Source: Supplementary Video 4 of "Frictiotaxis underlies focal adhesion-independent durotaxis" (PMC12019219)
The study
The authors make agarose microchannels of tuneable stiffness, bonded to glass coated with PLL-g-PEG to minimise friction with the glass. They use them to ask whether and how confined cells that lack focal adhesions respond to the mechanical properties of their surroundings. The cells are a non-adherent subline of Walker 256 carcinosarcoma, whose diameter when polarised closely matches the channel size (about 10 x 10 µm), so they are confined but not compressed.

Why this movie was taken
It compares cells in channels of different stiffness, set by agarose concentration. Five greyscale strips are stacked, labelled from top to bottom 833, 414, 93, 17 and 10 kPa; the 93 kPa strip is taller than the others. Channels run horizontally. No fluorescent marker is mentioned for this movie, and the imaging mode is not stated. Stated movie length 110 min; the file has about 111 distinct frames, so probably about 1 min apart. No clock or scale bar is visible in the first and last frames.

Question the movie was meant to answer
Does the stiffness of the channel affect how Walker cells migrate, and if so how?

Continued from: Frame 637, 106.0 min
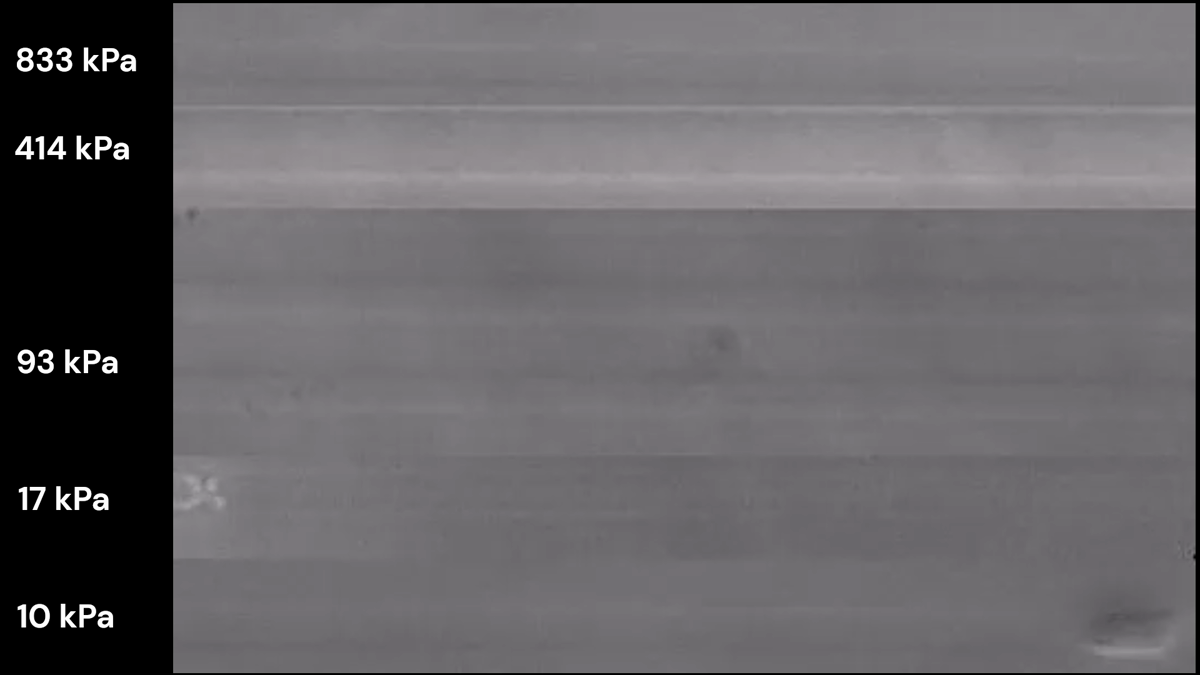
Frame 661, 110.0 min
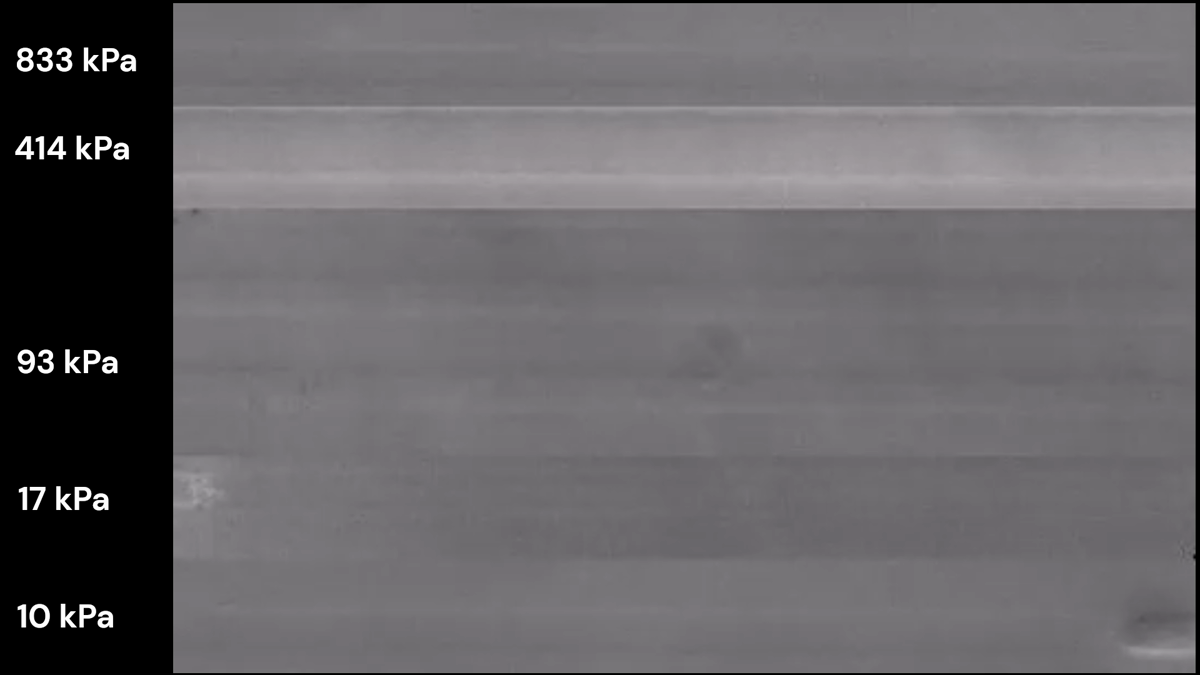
The 10 kPa cell keeps migrating and completes its crossing: its rear advances by just over a quarter of its length in 4 minutes, and its front reaches the field edge near 108 minutes. That is only about half the pace of its last burst, but without a stall, so rear contraction and cortical flow probably persist.

The 17 kPa follower's knobs, probably blebs, give way to a curved lobe and then a finer cluster, with no net advance, so membrane activity still does not translate into travel.

Across the whole movie, the first cells cross in stiffness order. The 833 kPa front reached the field edge near 27 minutes, the first 414 kPa front near 29, the 93 kPa front near 49 and the 17 kPa leader's between about 84 and 89, although that recording has a break at 32 minutes. The 10 kPa front arrives last, after four times as long as the 833 kPa front. Stiffness therefore seems to bias average speed despite fluctuations, without visible need for focal adhesions. Whether wall deformation, friction or altered cortical flow is responsible cannot be seen, and these are mostly single cells.

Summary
Walker cells migrate through the channels without focal adhesions. In earlier work on confined cells, rearward cortical flow was coupled to the walls by non-specific friction (PMC10457269). Neither flow nor force is visible here; the movie shows whole-body travel. All five cells set off in the same direction. By 25 min the 833 and 414 kPa cells had gone about twice as far as the 93 kPa cell and about four times or more as far as the 17 and 10 kPa cells. If the cells fill 10 µm channels, that is roughly 6, 3 and 1.5 µm/min. Fronts kept reshaping, often with knobs that are probably blebs, while most bodies advanced without matching stalls.

A second 414 kPa cell entered near 27 min. The 833 kPa cell stalled, then reversed by 42 min and travelled back until it left by 80 min. The 93 kPa cell's front left near 49 min and its rear by 55 min, and the 17 kPa leader was gone by about 94 min. The 10 kPa cell slowed and recovered repeatedly, reaching the field edge near 108 min. A second 17 kPa cell appeared near 65 min and then barely advanced.

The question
Partly. Stiffer channels went with faster migration: the ranking is clear at 25 min, and first crossings follow stiffness (about 27, 29, 49, 84–89 and 108 min). The 17 kPa strip jumps at 32 min with a change of focus, probably a break in that recording, so its crossing may really take longer. The softest-channel cell still migrates, so stiffness seems to tune speed rather than permit movement.

Each channel shows only one or two cells, and individual variation is large. From 47 to 76 min the second 414 kPa cell averaged little over half the first one's early speed, close to the 93 kPa cell's. A plateau at high stiffness is therefore unproven, and the mechanism is not shown.

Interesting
1. The 833 kPa cell reverses polarity (about 36–42 min) and returns at roughly 85% of its outbound speed. I am fairly sure of the reversal, assuming it is one cell, but not of its cause. Reversals are frequent in another movie of Walker cells in agarose channels, both beside other cells and in open channel. In an actin-labelled Walker cell the knobbed rear becomes the front within a few minutes as actin brightens at the opposite end. Imaging myosin II and actin in longer channels, with and without neighbours, would separate contact from spontaneous switching.

2. The 17 kPa leader's frontal neck and lobes form and vanish with little effect on its pace, suggesting that traction comes from the body. I am moderately sure of the decoupling and less sure of the traction. The polarity is also unusual: in the actin-labelled cells I compared, the neck and knob trail behind a rounded front. Tracking cortical flow together with wall displacement, using beads in the agarose, would locate the force.

3. The second 17 kPa cell keeps remodelling its front but barely advances from 69 to 110 min, in a channel the leader crossed. Its polarity could be weak, its rear trapped, or its channel altered by the leader. I am sure its front stalls, but not why, because its rear is out of view. Wider fields, comparison of many leaders and followers, and local myosin activation would separate these explanations.

